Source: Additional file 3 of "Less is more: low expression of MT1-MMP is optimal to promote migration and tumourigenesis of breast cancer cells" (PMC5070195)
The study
The authors made MCF-7 breast cancer cell lines that stably express different amounts of MT1-MMP, a membrane-bound protease able to cut extracellular matrix, and compared their matrix degradation, migration, viability, 3D growth and behaviour in chicken embryos.

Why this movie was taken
It is one of four matching movies, one per cell line, used to follow cell movement and matrix degradation together. This one shows the parental MCF-7 line, without added MT1-MMP, as the comparison for the three overexpressing lines. Cells stably express zsGreen (green, fills the cytoplasm) and sit on a coverslip coated with Alexa594-labelled gelatin (red); places where gelatin is degraded would lose red signal. Control medium contains 0.1 % DMSO. Single overlay panel, widefield fluorescence, 10× objective, 37 °C, 5 % CO2. One frame every 10 min for about 20 h; printed clock in hours:minutes, 00:00 to 19:50. Scale bar 100 µm.

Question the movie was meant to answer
How do individual parental MCF-7 cells behave and move over about 20 h, and does the gelatin layer beneath them change?

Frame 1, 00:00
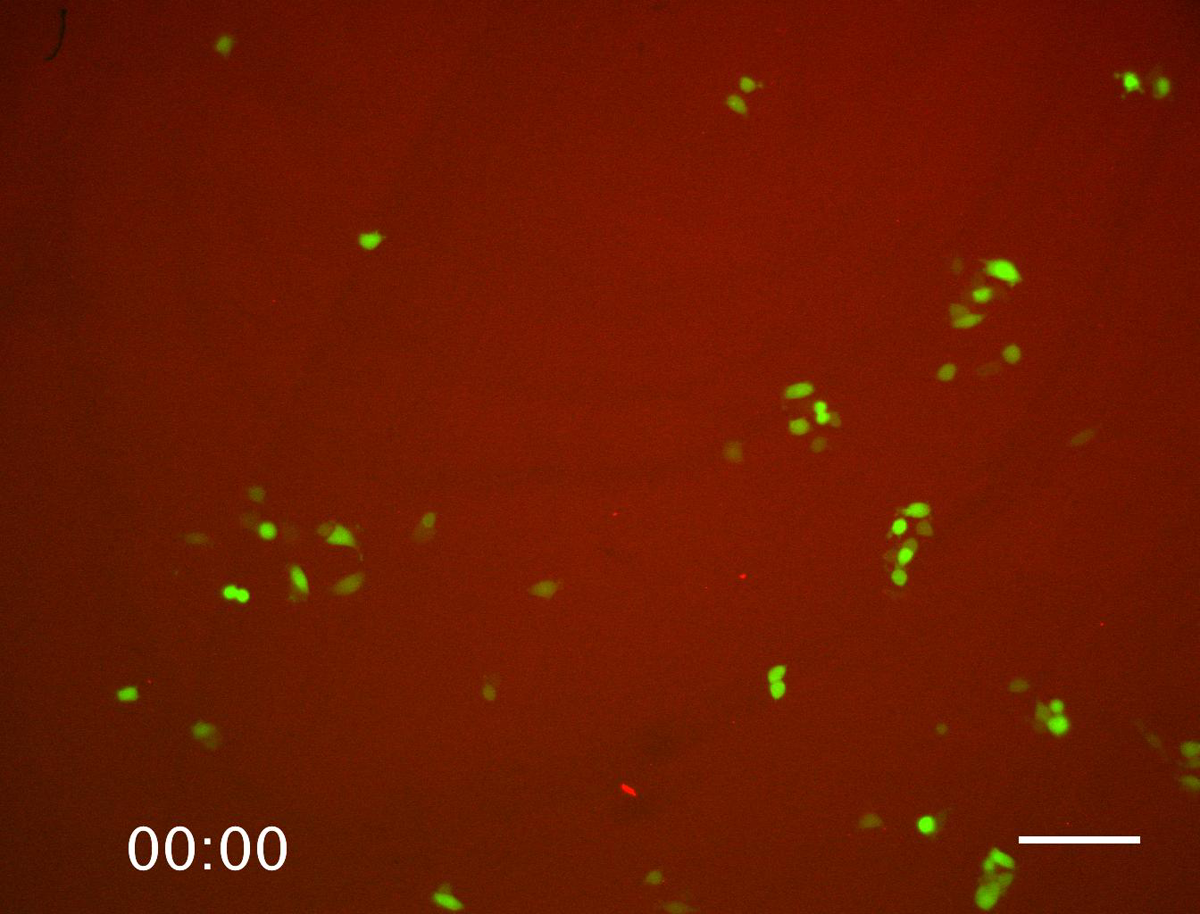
MCF-7 cells are luminal, oestrogen-receptor-positive breast cancer cells that keep E-cadherin, so in culture they usually adhere to one another in epithelial islands and migrate weakly. From other work, they make little or no MT1-MMP, the membrane-anchored collagenase that lets invasive cells cut pericellular matrix and activate proMMP-2. Here the parental cells, filled with cytoplasmic zsGreen, rest on Alexa594-gelatin, which they can grip through integrins; a cell that proteolysed it would leave a dark patch or track. The movie therefore sets the baseline for movement and matrix loss without added protease.

At the start the cells are attached but sparsely spread, as singles, touching pairs and loose groups of roughly three to eight. Some are compact, round and bright, probably thick and incompletely spread or near division; others are flatter, angular or elongated and dimmer, though zsGreen expression also varies between cells. The tightly apposed round pairs could be recent daughters or simply adhering neighbours; one frame cannot tell. A few cells extend short protrusions, so some are already probing the substrate. The gelatin is continuous around the cells, with no cell-shaped clearings, although bright zsGreen could hide small losses directly beneath a cell.

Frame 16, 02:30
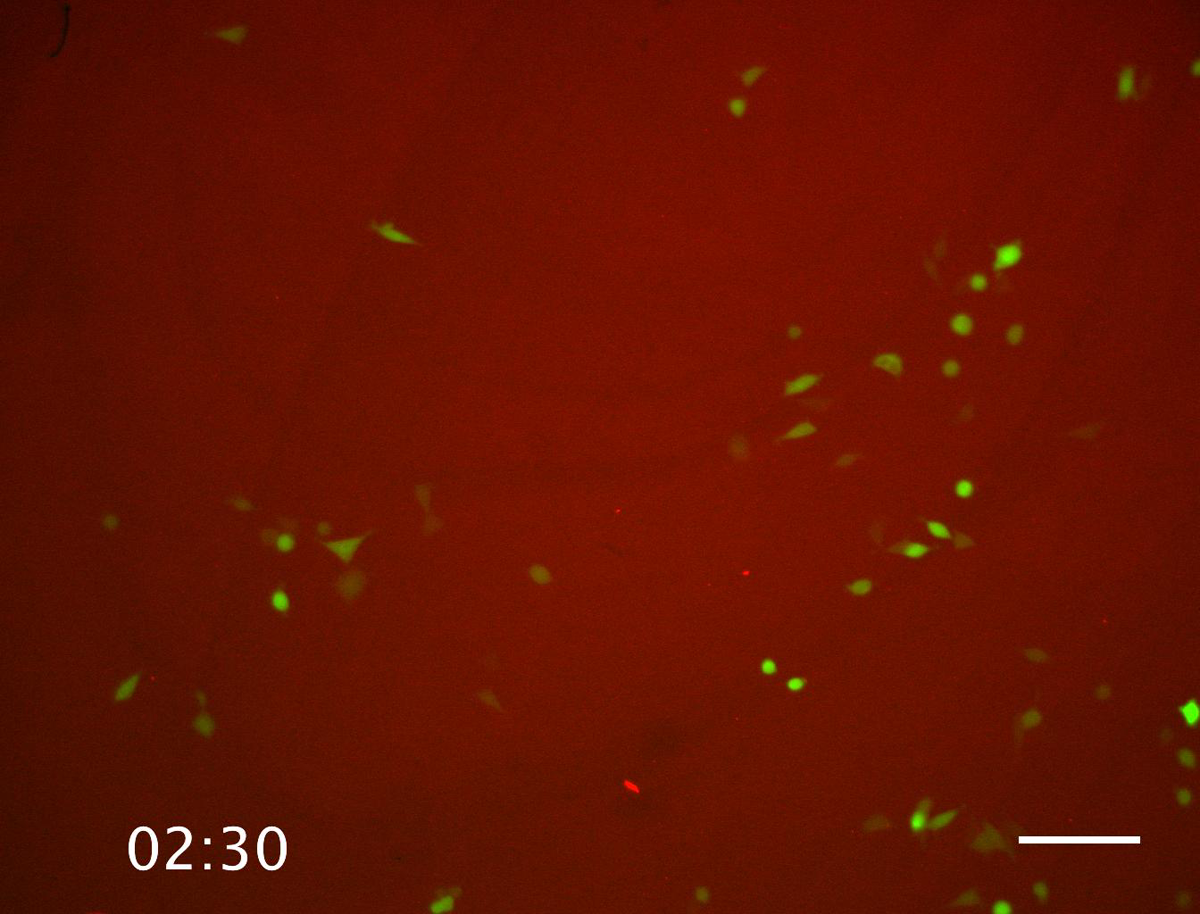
The parental cells are spreading and loosening their contacts, with more movement than the weak migration I expected from MCF-7. Over 2.5 h, several compact groups open into separated cells. One cell leaves the central cluster and travels roughly 60–70 µm, while the elongated group below it sheds cells from both ends. The tightly apposed round pair first pivots together, then parts after about 01:20 to leave a clear gap. An isolated round cell becomes a spindle by 01:20 but barely advances, so shape change and migration are separable here.

Probably, actin-driven protrusion and new integrin grip on gelatin, together with actomyosin pulling, outcompete cadherin contacts that are still immature. Daughter cells separating after division could also explain the pair, but no division is visible. Spreading thins some cells, but cells that stay round also lose roughly a fifth to a third of their zsGreen signal, so most of the general dimming is not a shape change.

The substrate exposed where cells sat shows no cell-shaped loss or trail; the field-wide dimming fits bleaching or illumination rather than local proteolysis. Movement here therefore needs no detectable gelatin clearance.

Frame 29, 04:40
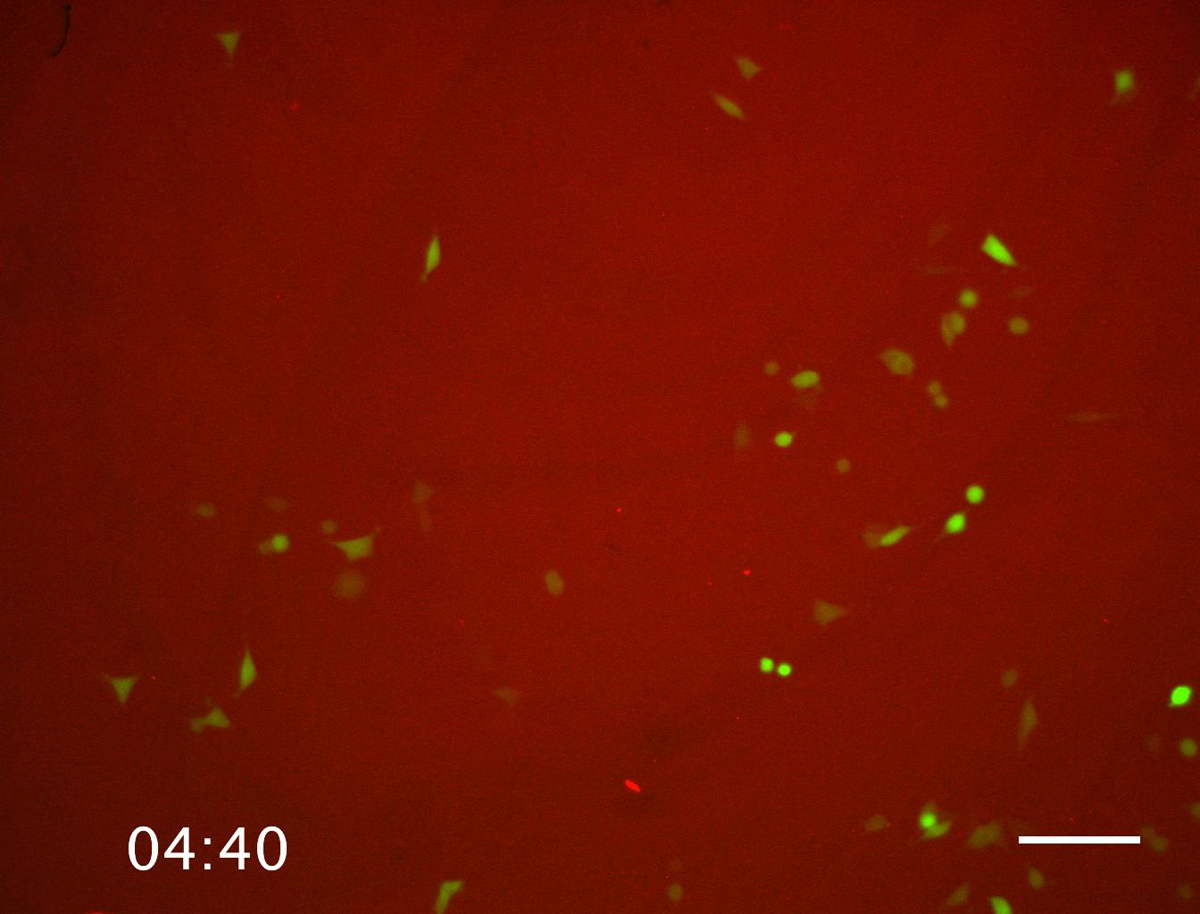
The cells are cycling between gripping the gelatin and letting go, and a few divide. The isolated spindle retracts into a bright ball by 03:10, then re-elongates roughly at right angles by 04:40 without dividing, so it has probably lost one polarity axis and built another. A round cell in the left group stretches into a long spindle by 03:10, shortens by 03:40 having shifted tens of micrometres, then mostly reshapes in place. That fits front extension followed by actomyosin-driven rear release.

Contacts are reversible too: the bright pair closes, reopens and closes again, so its earlier parting was not dispersal.

Three divisions are probable. In the upper right cluster, a bright ball uncovers a dimmer neighbour by 02:50, probably an overlapping cell sliding out, and then itself splits into two equal bodies at 03:10. A round dim cell below it becomes a touching doublet by 04:20. Alone in the centre, a dim cell that had stayed round becomes two equal bodies at 04:10 and resettles as one outline by 04:40.

Vacated gelatin shows no holes or tracks. Its signal has recovered across the field, so the earlier dimming was illumination variation rather than bleaching.

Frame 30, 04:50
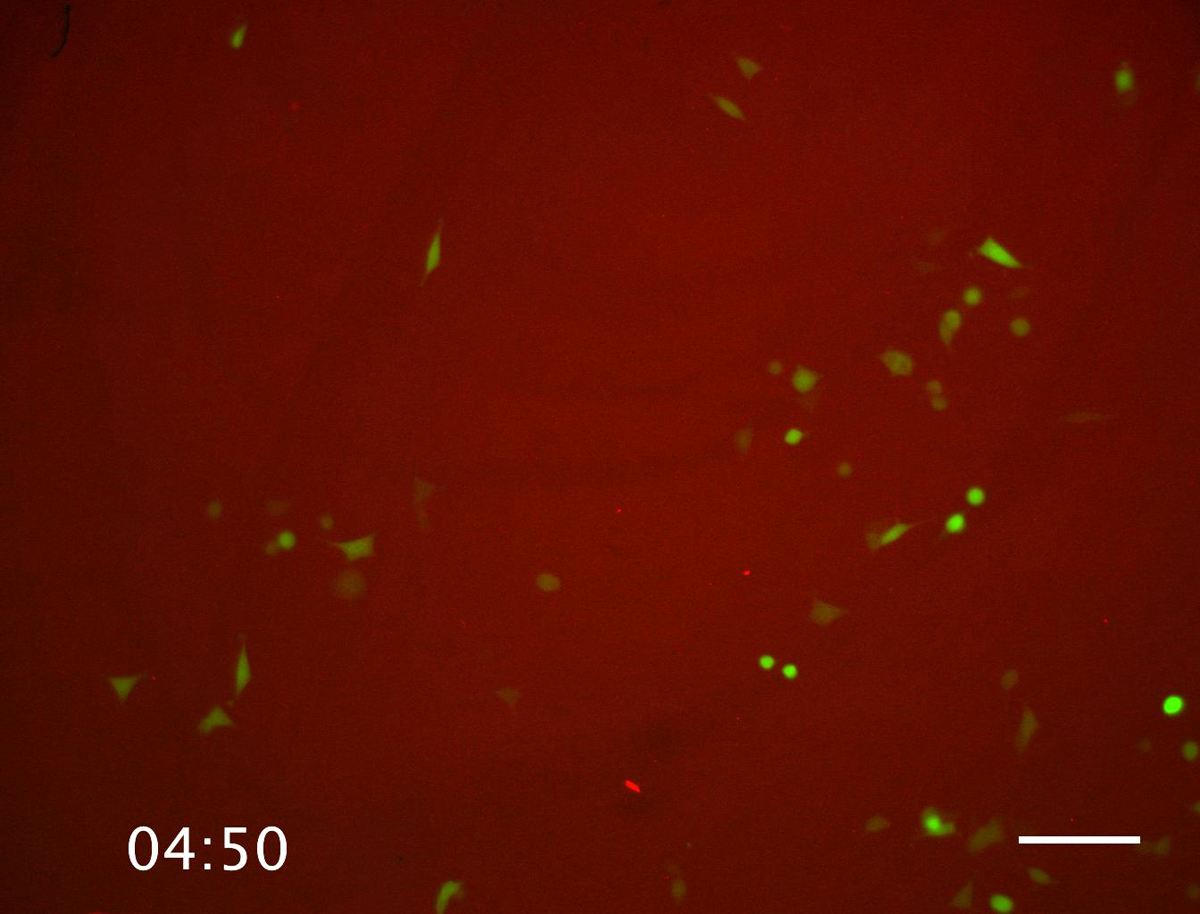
Within ten minutes, a few cells pull in their edges and step forward while most stay anchored, so the grip-and-release cycle can turn over on a scale of minutes. The very bright cell near the right edge had a short point directed down and left. Its body shifts about 10 µm that way and rounds towards a smooth egg shape, as if actomyosin contraction drew it onto its own protrusion; rounding before mitosis could look similar at this stage. The three-cornered cell at upper left loses its lower and left corners and collapses into a compact spindle about 10 µm up and to the right, which fits release of its trailing adhesions. The isolated spindle instead lengthens at its upper tip with little body movement, so it is still extending.

The bright round pair separates slightly again, and given its history this is probably another loose-contact fluctuation. Gelatin uncovered by the shifting cells shows no holes; the broad dimming is again uneven illumination.

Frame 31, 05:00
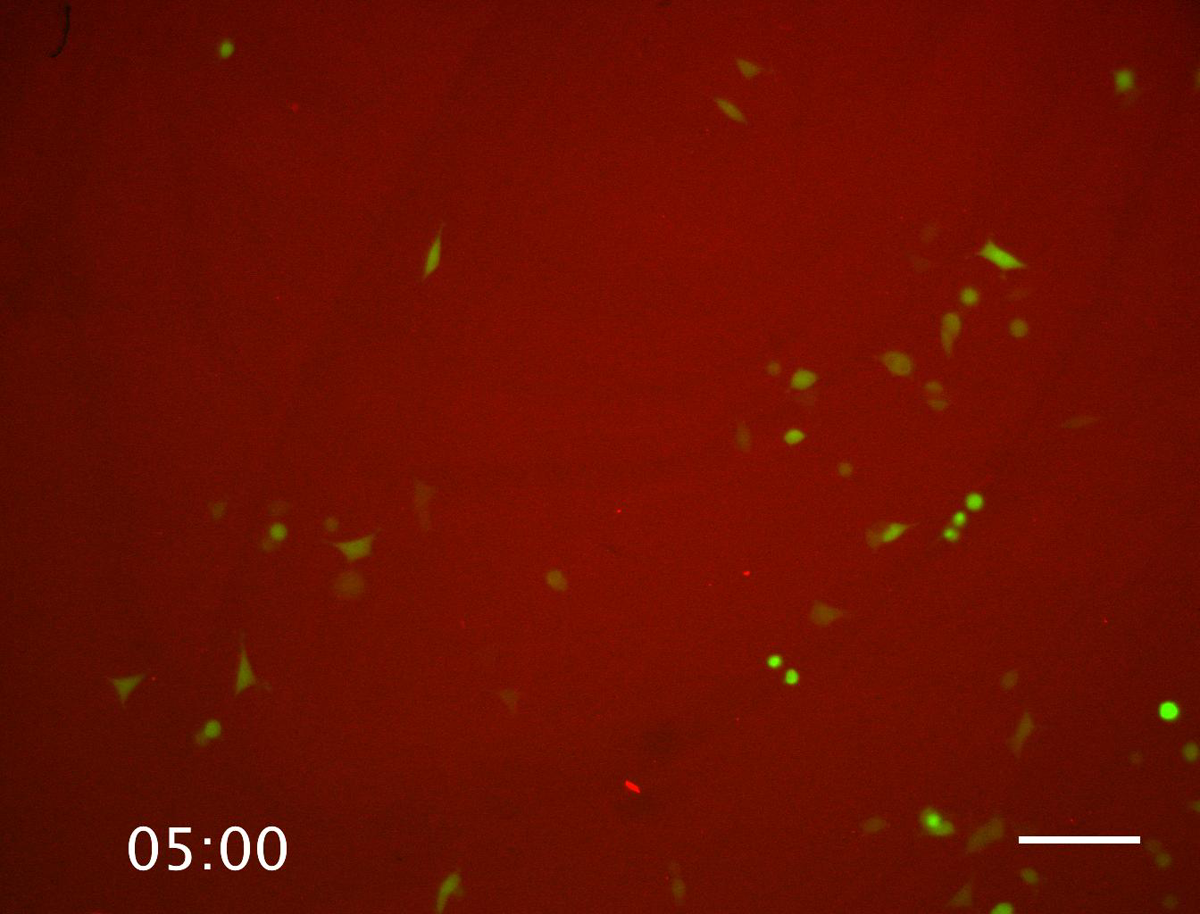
A cell in the right-hand group divides, the clearest division so far. The lower cell of the bright pair, round and about 15 µm across at 04:50, is now two touching bodies of similar brightness, each roughly 11–12 µm wide. That is close to what halving its volume would give, so anaphase and furrow ingression probably fell within these ten minutes. A hidden neighbour sliding out is less likely. The daughters line up with a faint tail at the mother's lower left. In other cells, division tends to follow the long axis the cell had before rounding; whether retraction fibres or an internal memory carries that axis is debated (PMC4910015, PMC7521479), so earlier adhesion may have set it here.

Elsewhere, the angular cell at lower left collapses into a bright ball with a dim remnant beside it, and the elongated cell at top left rounds up about 15 µm away. Either could be adhesion release or entry into mitosis. The bright pair further down pivots and closes slightly, supporting fluctuating contact.

The newly exposed gelatin remains intact, so rounding, moving and dividing leave no visible clearance.

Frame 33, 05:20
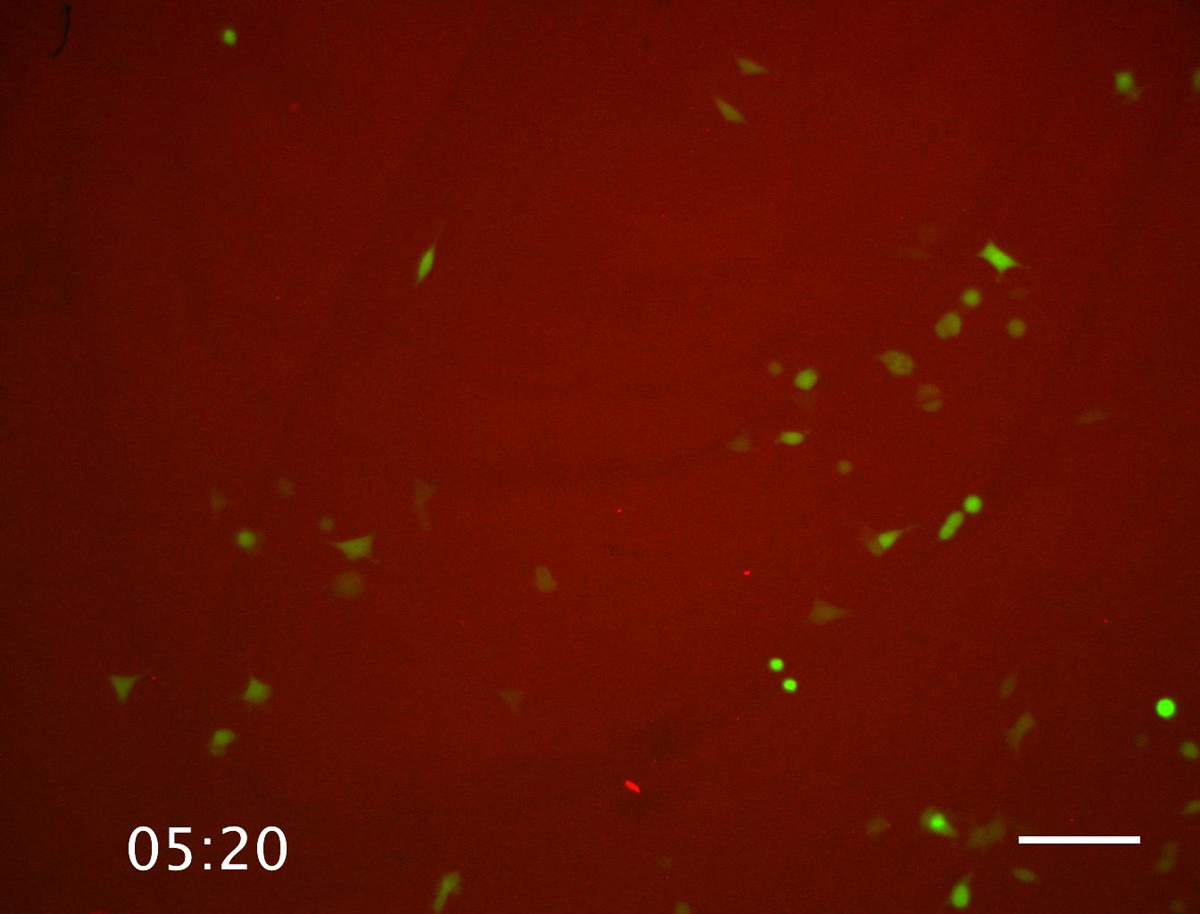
The new daughters in the right-hand group are settling back onto the gelatin as a pair, which supports the division call. Their cleft shallows and by 05:20 they form one elongated body about 25–30 µm long, still beside the round neighbour. They are probably flattening against each other as adhesions rebuild after mitosis; fusion after failed cytokinesis cannot be excluded at this resolution.

The bright round pair stretches into contact at 05:10, then parts and rounds by 05:20, so these contacts can form and break within minutes.

In the left group, a round cell shifts about 25 µm, mostly in the first ten minutes, a burst that suggests sudden adhesion release. The tall pointed cell below steadily withdraws its upper tip as its body moves about 20 µm away, fitting actomyosin retraction. The ball at lower left reopens into a bean shape without daughters, favouring adhesion release over mitosis; the top-left cell stays round and unresolved.

Vacated gelatin shows no holes or tracks.

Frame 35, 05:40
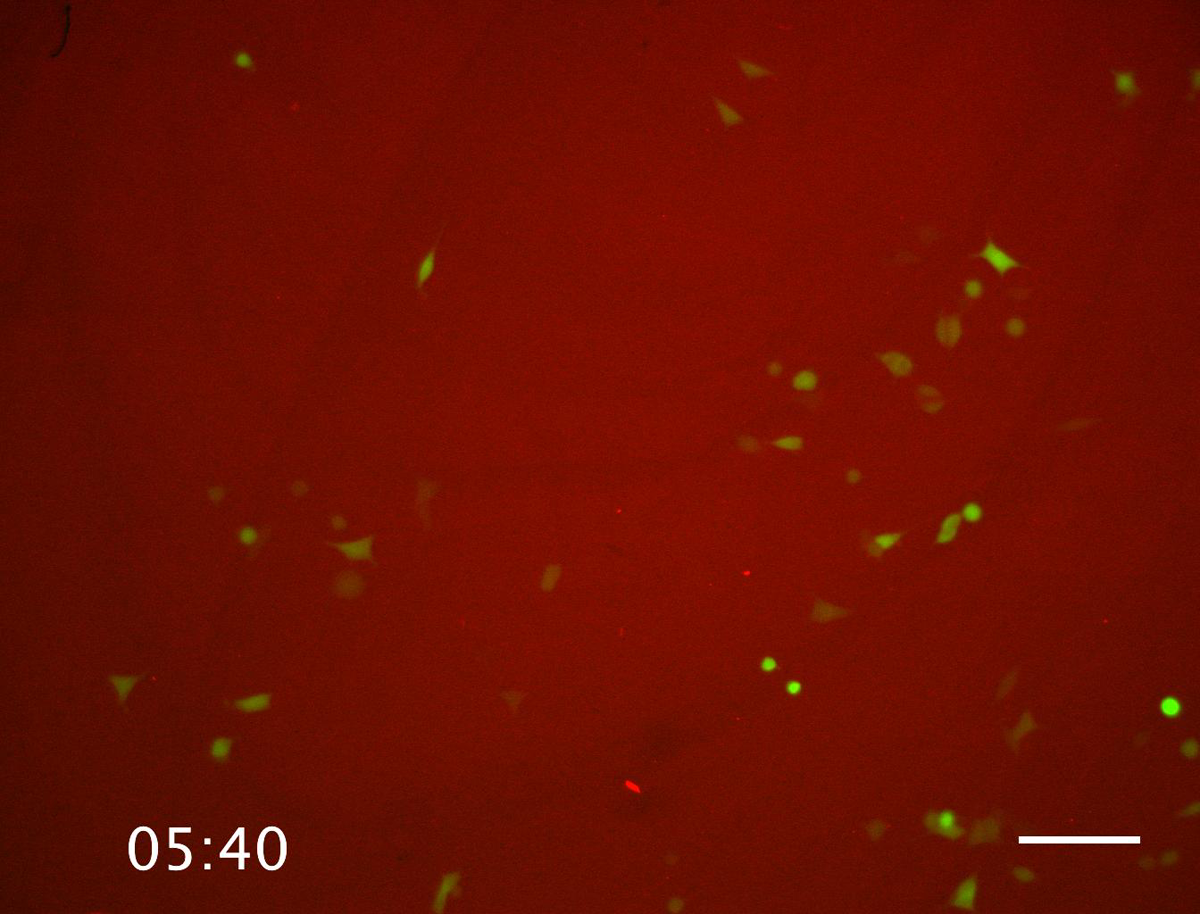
The daughters in the right-hand group stay joined as they flatten, but can now be told apart. Their elongated body, still smooth at 05:30, shows two staggered lobes by 05:40 with an oblique seam, as if they lay partly alongside each other. This makes fusion after failed cytokinesis less likely, and the round neighbour stays in contact.

The bright pair briefly stretches into ovals at 05:30, then rounds again, with its centre spacing up from about 20 to 28 µm. Small extensions that grip and then let go could produce these steps.

The top-left cell travels about 22 µm over the two intervals while staying small and round, with no sign of division. Weakly attached movement, perhaps partly passive drift, fits better than mitosis. The formerly tall cell at lower left completes its tip withdrawal and lengthens sideways, suggesting a rebuilt polarity axis. In the centre, a cell rounds, then points toward its approaching neighbour.

The gelatin these cells leave remains unbroken, still with no detectable clearance.

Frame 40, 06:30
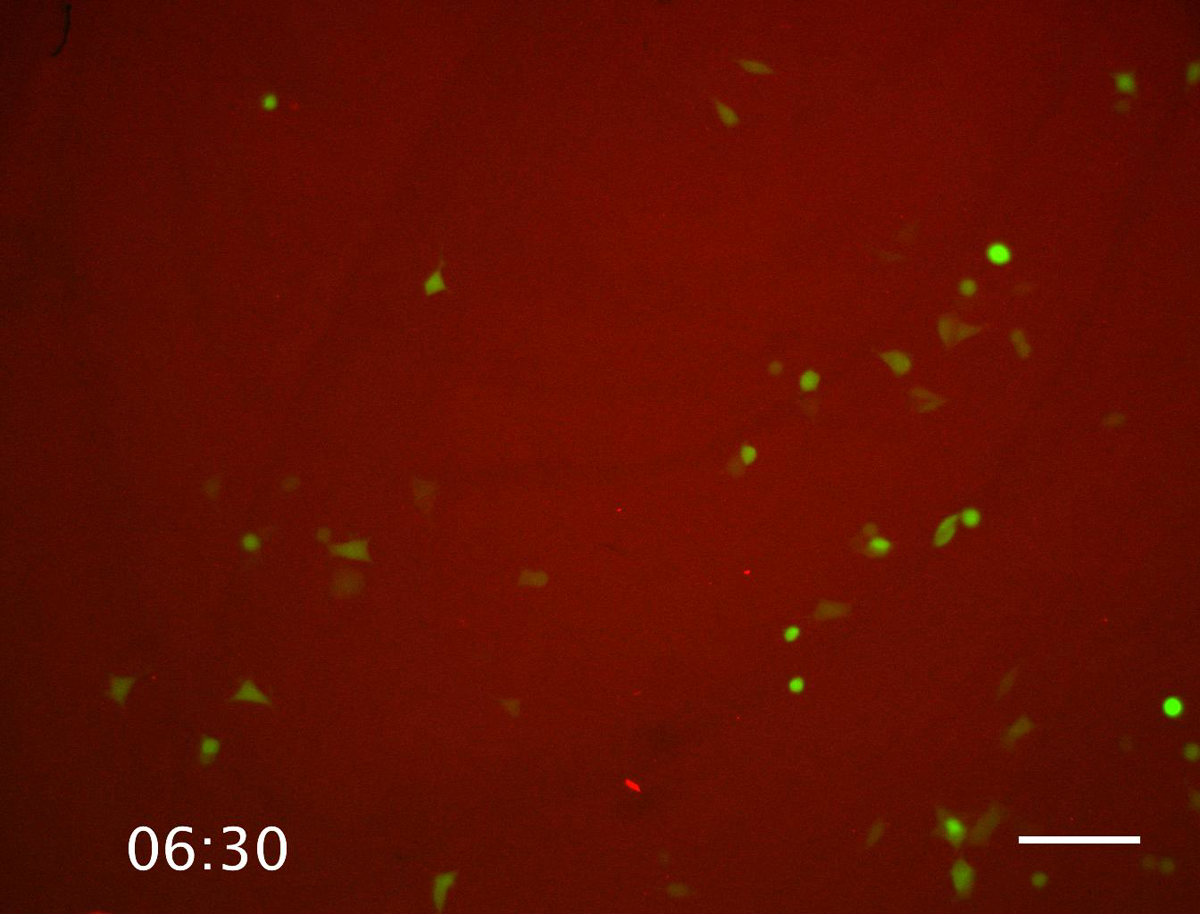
Another cell is probably entering mitosis. The bright four-cornered cell in the upper right cluster withdraws its corners over 50 min, becoming a smooth, brighter ball about 20 µm wide by 06:30. Cortical tension and adhesion disassembly would do this, though simple detachment is not excluded. Below it, a dim round cell becomes two small bodies by 06:00, then one elongated doublet, a probable division resettling much as the earlier pair did. Those earlier daughters remain joined, lying side by side in a leaf-shaped body with a visible seam.

In the bright pair, the upper cell shows a faint upward tip at 06:00, then moves that way, widening the spacing from about 22 to 43 µm, consistent with protrusion-led traction. A central spindle stretches, then recoils onto its neighbour. A dim round cell jumps about 45 µm to another group within ten minutes, perhaps partly by passive drift.

Vacated gelatin still shows no holes or tracks.

